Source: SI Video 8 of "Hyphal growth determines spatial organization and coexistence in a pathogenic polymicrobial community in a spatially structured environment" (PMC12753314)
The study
The authors grow Pseudomonas aeruginosa, Staphylococcus aureus and Candida albicans together, on open agarose surfaces and in microfluidic boxes inspired by lung alveoli, and ask how confinement affects the community.

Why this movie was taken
It tests the role of C. albicans cell shape. The C. albicans here is hgc1Δ/Δ, a yeast-locked strain lacking a cyclin-related gene needed for the switch to hyphae. It is mixed with P. aeruginosa (eCFP) and S. aureus (eGFP). Red is a false colour: C. albicans was segmented from brightfield, so red is not a fluorescence signal. This caption does not give the bacterial colours; in the companion videos P. aeruginosa is blue and S. aureus green. Fluorescence is overlaid on brightfield. One square box is shown, 150 µm per side and 8 µm deep, with one closed end and an entrance onto a channel perfused with artificial sputum medium at 37 °C. Imaging is hourly; the printed clock runs from 00:00 to 23:00 hours.

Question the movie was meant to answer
When C. albicans is this mutant, where is each species in the box over time, and how does the space each occupies change?

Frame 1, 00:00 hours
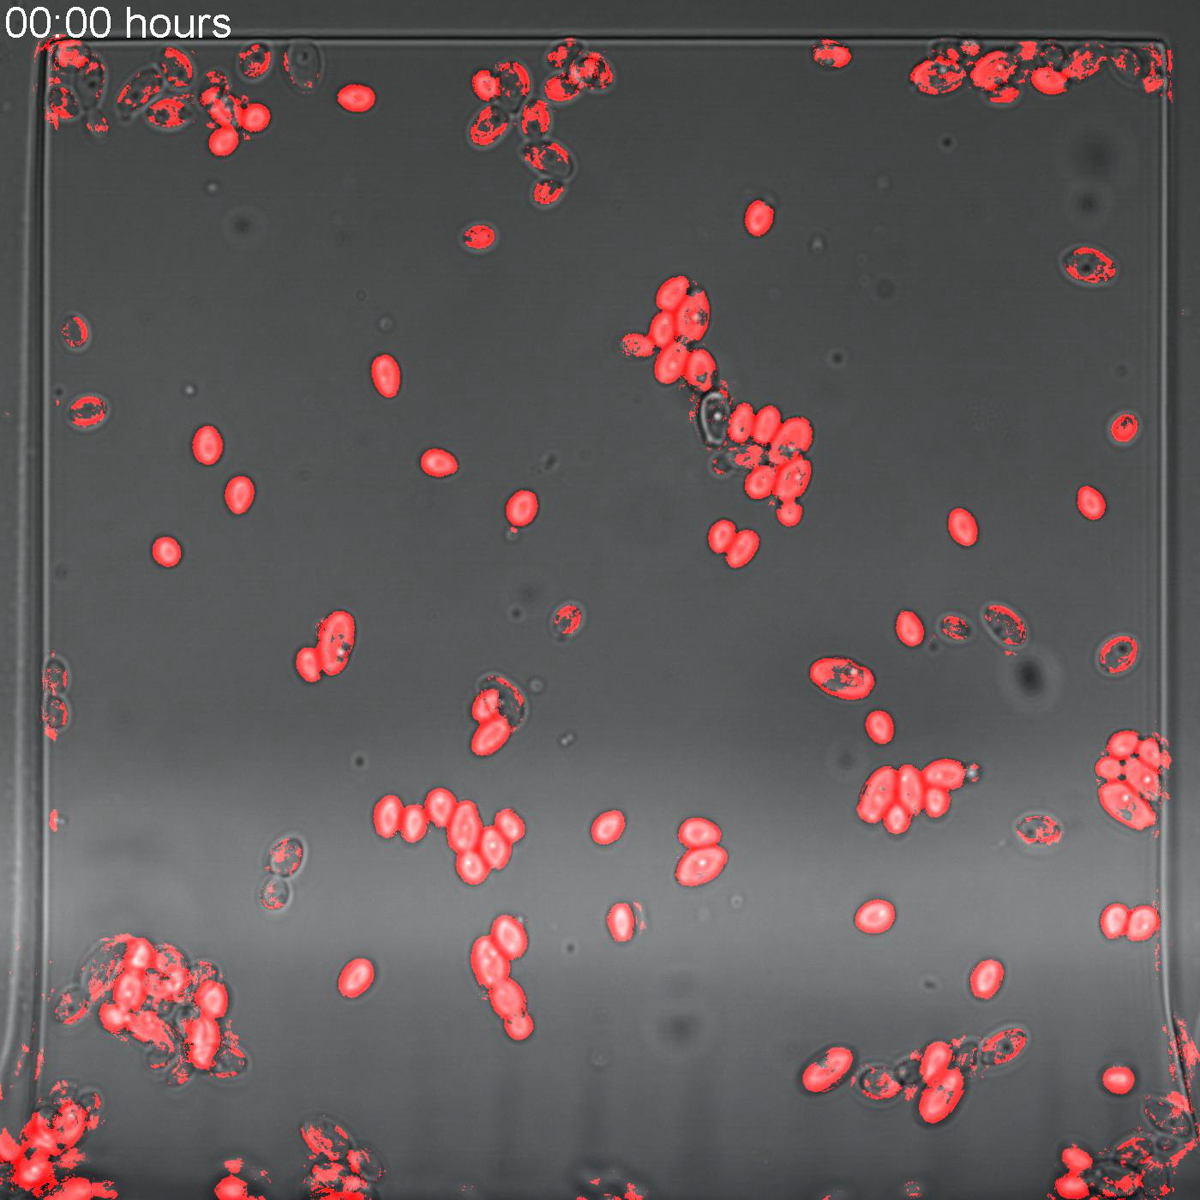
Three microbes share a shallow chamber fed only from its open end: nutrients and oxygen enter from the perfused channel mainly by diffusion, and cells can leave only that way. *P. aeruginosa* is a motile rod that in other work suppresses *S. aureus* with secreted respiratory inhibitors and lytic enzymes, and attacks *C. albicans* hyphae more readily than yeast. *S. aureus* is a non-motile coccus that grows as clusters. *C. albicans* normally forms hyphae at 37 °C: Hgc1 partners the kinase Cdc28 to sustain growth at the tip and keep daughter cells attached. Without Hgc1 the fungus should keep budding, so the experiment asks whether compact yeast, rather than filaments, can still hold space against the bacteria.

At the start, *C. albicans* is the only species clearly detectable. Its cells are ovoid, about 4–7 µm long, with no filaments, and they lie as singles, mother–bud pairs and small clusters, some gathered along the closed end and near the mouth. Most of the floor is empty. The patchily marked cells probably sit at another height in the 8 µm gap, so the segmentation underestimates fungal area. No bacterial fluorescence is evident; any bacteria here are probably too few or dim to register.

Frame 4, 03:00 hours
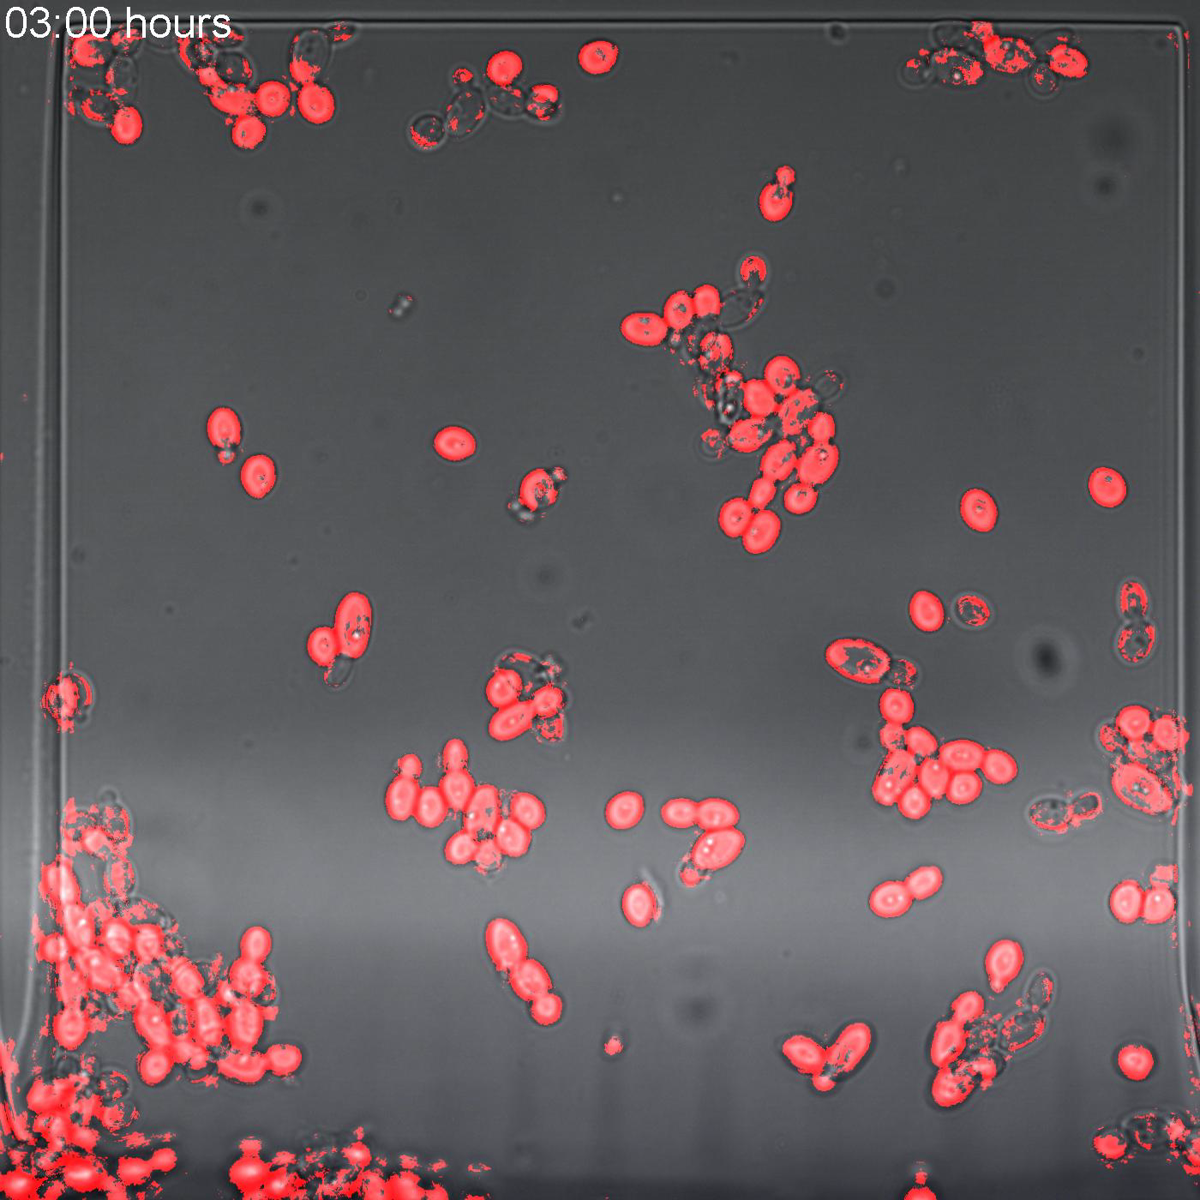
The yeast-locked *C. albicans* has started dividing, and it does so by budding. The solitary cell near the closed end now carries a bud, a single cell nearer the mouth has become a mother–daughter pair, and the chain in the mouth-side half has sprouted several new buds. Daughters stay as ovoids beside their mothers, so clusters widen locally instead of sending out filaments, as expected without Hgc1-sustained tip growth. Several singles remain unbudded, probably still recovering from loading.

The largest cluster, beside a side wall near the mouth, spread onto that wall within the first hour, too fast for division alone; cells probably shifted or arrived from elsewhere, with budding adding more later. Some loose singles disappear, so detachment and drift also shape occupancy. The mouth fills too, by growth, arrival from the channel, or both.

Bacteria are present although no fluorescence is detectable yet. A thin rod against one yeast near the mouth lengthens from about 4 to 7–8 µm, probably growing *P. aeruginosa*, and a tiny round body on a central yeast becomes several, probably dividing *S. aureus*.

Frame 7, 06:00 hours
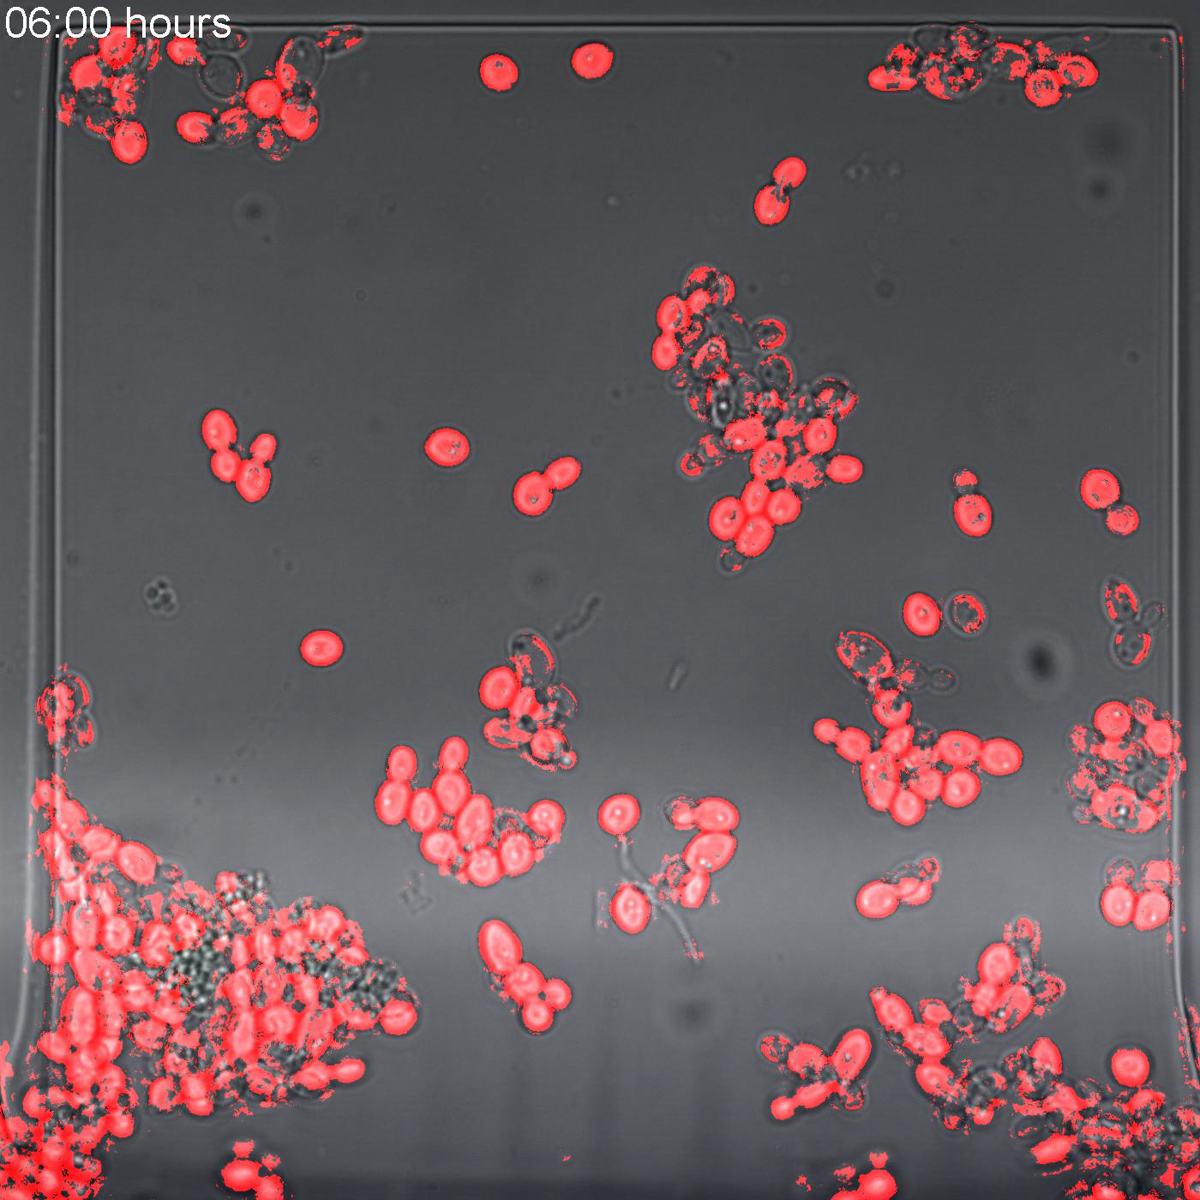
Bacteria are now establishing among the yeast. Packets of tiny round cells appear inside the big cluster by the side wall near the mouth, as specks at 04:00 and as several granular patches by 06:00. Their grape-like packing suggests *S. aureus*, whose daughters stay together. The yeast may shelter them from drift, since a packet on an exposed central yeast is gone by 05:00 and loose packets on the open floor change place; but in the paper's companion box without *C. albicans*, packets settle near the same side wall by 06:00, so yeast are not required. Two thin rods, one beside a yeast near the mouth and one mid-box, lengthen into filaments or chains, probably growing *P. aeruginosa*. Fluorescence is still too weak to confirm either species.

*C. albicans* keeps budding without filaments, but unevenly: the bud near the closed end reaches nearly mother size, singles near the far side wall bud only by 05:00–06:00, and one central cell never buds. The big cluster's area grows by about 15–25% each hour, a pace budding could supply, although its edge jumps some 14 µm between 03:00 and 04:00, so cells also rearranged. Loss continues: a closed-end group leaves one cell behind, and part of the mouth mass disappears, consistent with weakly anchored yeast being carried off.

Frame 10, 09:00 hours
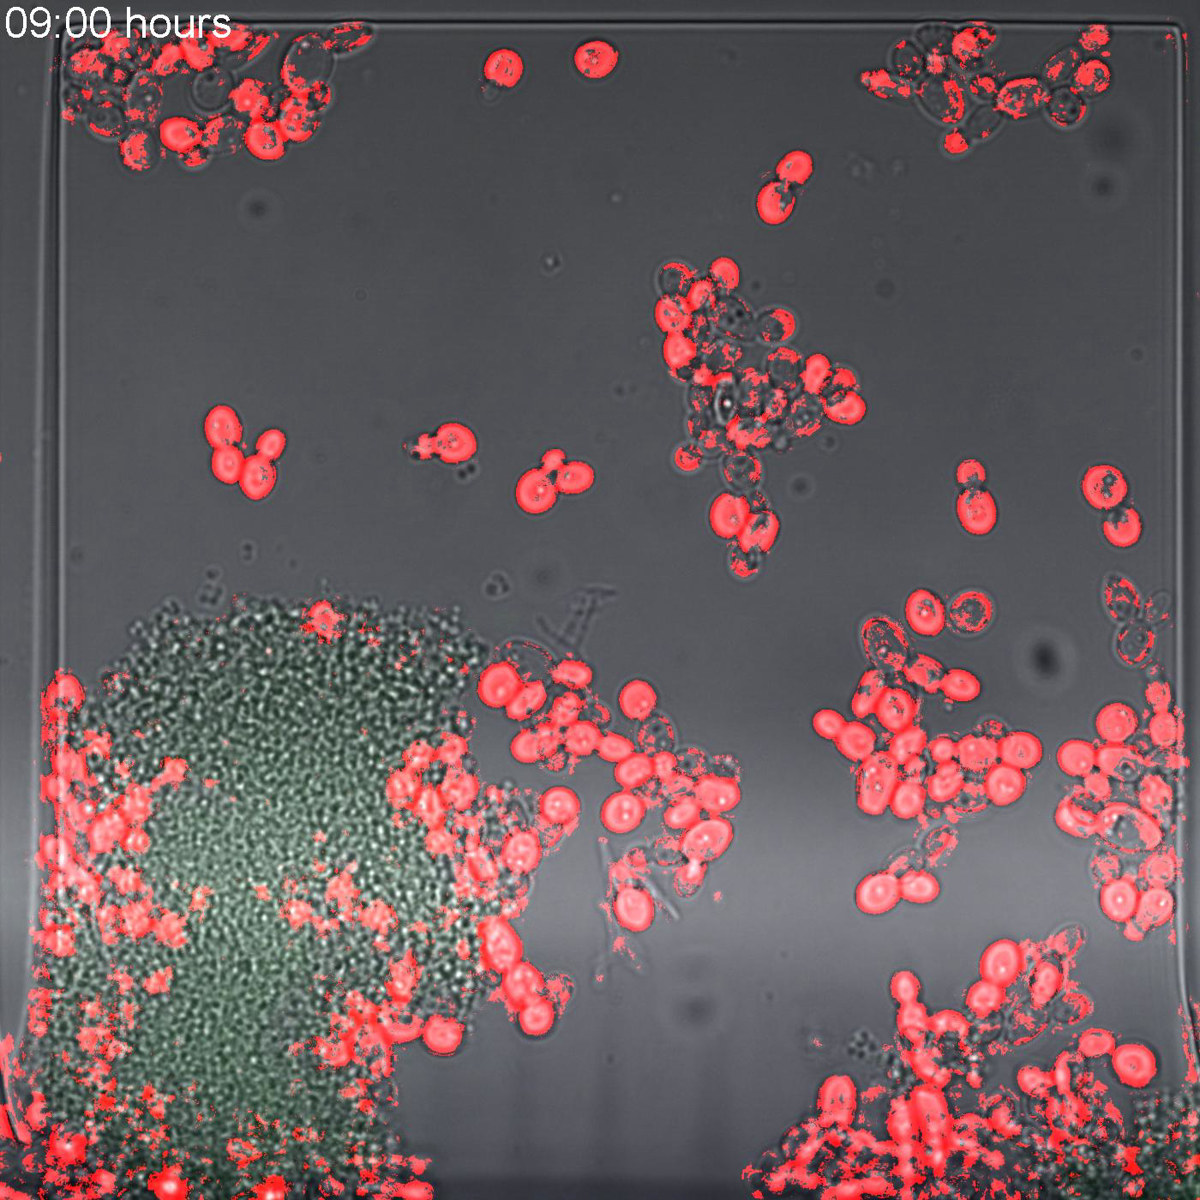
*S. aureus* has now broken out of the yeast pocket where it started. The granular patches merged between 07:00 and 09:00 into one dense mass of cocci, and eGFP emerges in it, confirming the earlier identification if the companion colours hold. The front advanced some 35–40 µm toward the closed end, without the cells needing motility: dividing cocci stay together, so growth probably pushes the mass outward in this shallow gap.

The once-continuous *C. albicans* cluster is now split, with yeast along the side wall and the opposite flank and a few scattered inside. Compact yeast seem to be shouldered aside, though cocci may also hide them from segmentation. A solitary yeast ahead of the front is now embedded in its rim.

Elsewhere budding is slow: one long-unbudded central cell finally buds, while several mother–bud pairs barely change and the mid-box cluster loses cells. The probable *P. aeruginosa* rods have multiplied only slightly, with no clear eCFP.

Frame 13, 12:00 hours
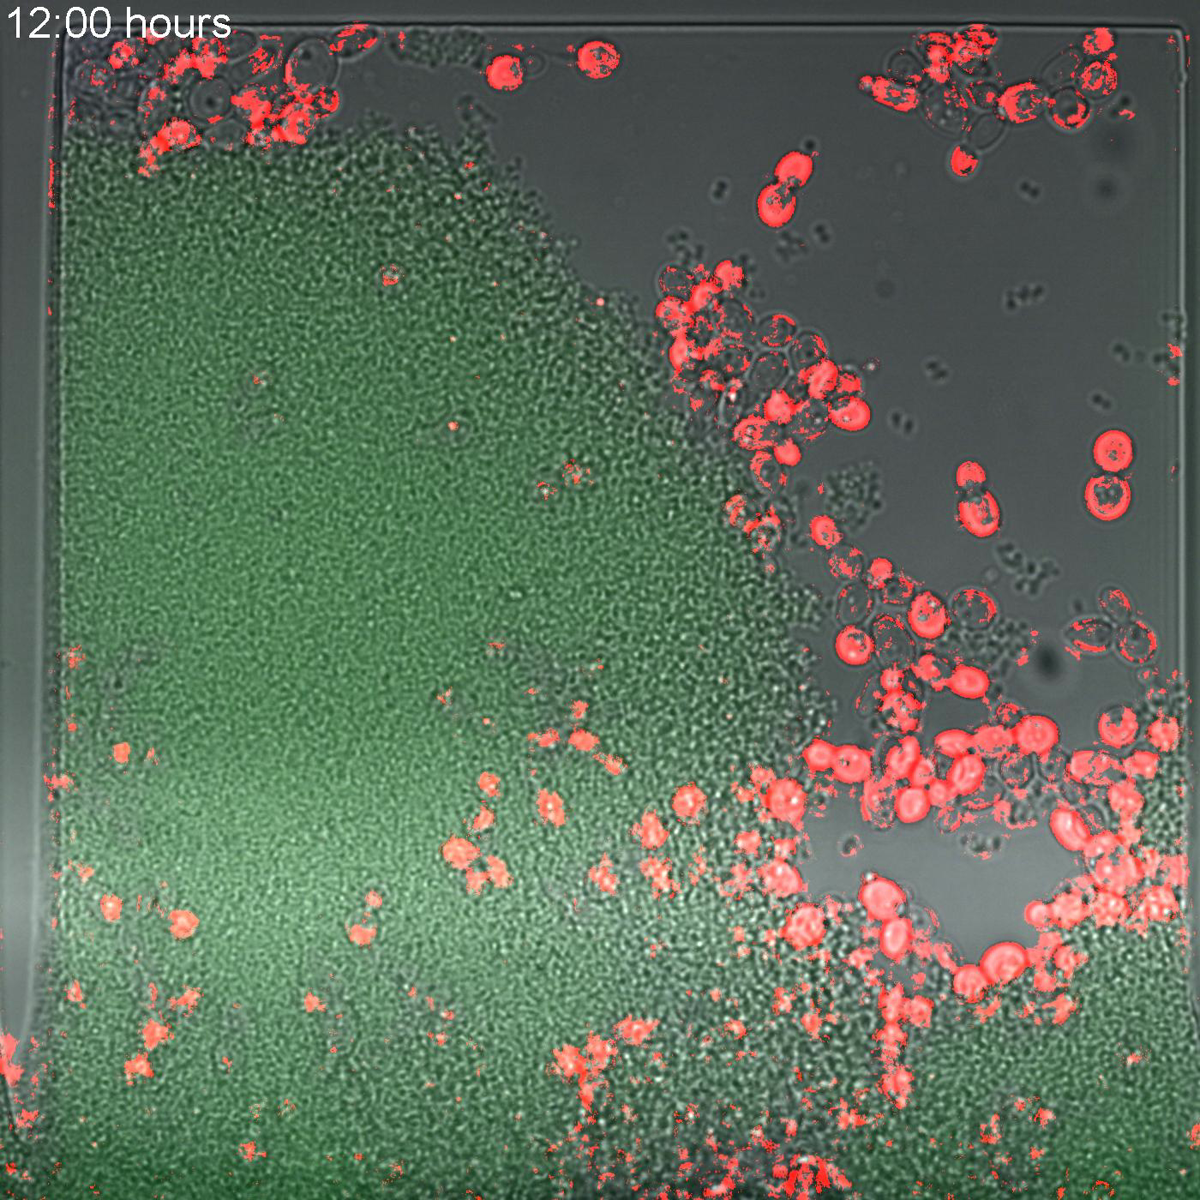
*S. aureus* is taking over by bulk growth, its mass more than tripling in area to roughly two-thirds of the box. Its front advances about 20 µm each hour and now abuts the yeast at the closed end. eGFP brightens behind a dimmer rim, probably where cocci are stacked less deeply. A second *S. aureus* patch in the opposite mouth corner expands and joins the first by 12:00, so cocci now line the mouth and may intercept nutrients and oxygen.

*C. albicans* remains yeast-form and is both displaced and engulfed. Small mid-box groups meet the front at 10:00 and are inside it by 11:00; the flank cluster breaks into scattered cells, while other yeast are swept into an arc around a shrinking open pocket. Burial also hides yeast from segmentation, so lost marking need not mean death. The mid-box cluster stays coherent at the front.

The probable *P. aeruginosa* rods disappear as cocci overrun their sites. In one closed-end corner, however, fine-textured bacteria fill the gaps between yeast from about 10:00, and a trace of eCFP is detectable there by 12:00. *P. aeruginosa* has therefore probably gained a foothold at the end farthest from the medium, ahead of the arriving cocci. Small *S. aureus* packets increasingly dot the remaining floor.

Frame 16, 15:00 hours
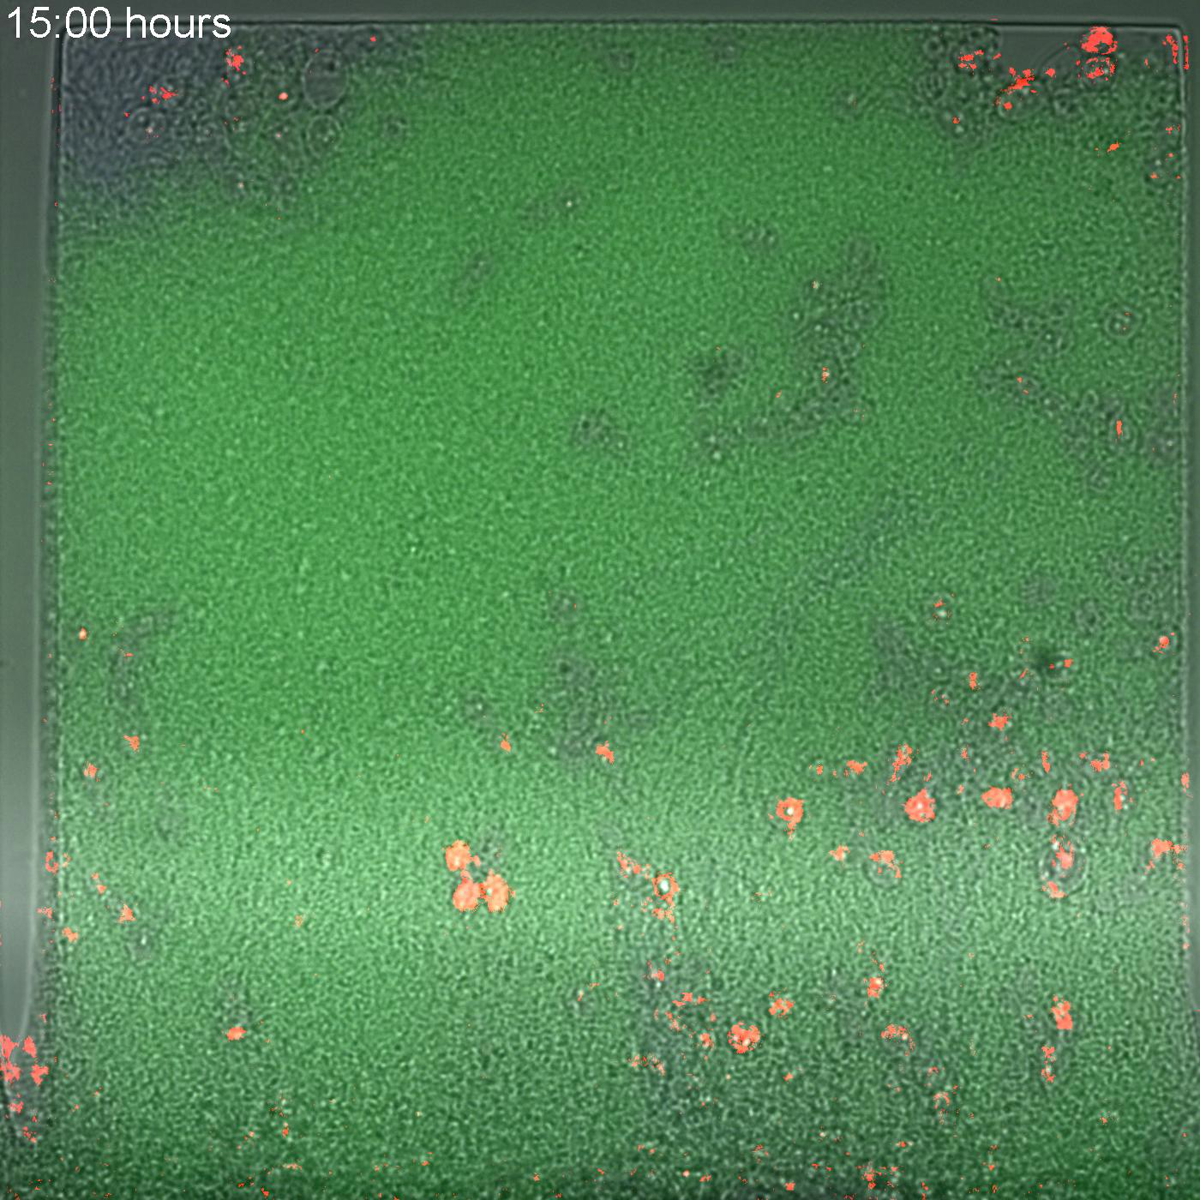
*S. aureus* closes off nearly all the remaining space, leaving only a small opening among yeast in one closed-end corner. Its front reaches the closed end and eliminates the open pocket by 13:00, then sweeps to the far side wall by 15:00. eGFP strengthens through most of the box, consistent with deeper packing and reporter accumulation.

A gap opens in the mass at the mouth at 13:00 but refills by 14:00. Probably flow shears away loosely held cells, and growth from inside, arrivals from the channel, or both replace them.

*C. albicans* fails to hold the front: its mid-box cluster is engulfed and broken up, though faint ovoid outlines show that some yeast persist where marking is lost. One buried trio barely moves, perhaps wedged between floor and ceiling.

In the other closed-end corner, the fine-textured patch among the yeast gains eCFP, faint at 13:00 and clear by 14:00, and reaches about 20–25 µm along the side wall. The cocci arrive all around it but do not erase it. *P. aeruginosa* therefore probably established there before the *S. aureus* front came, away from the rods overrun nearer the mouth.

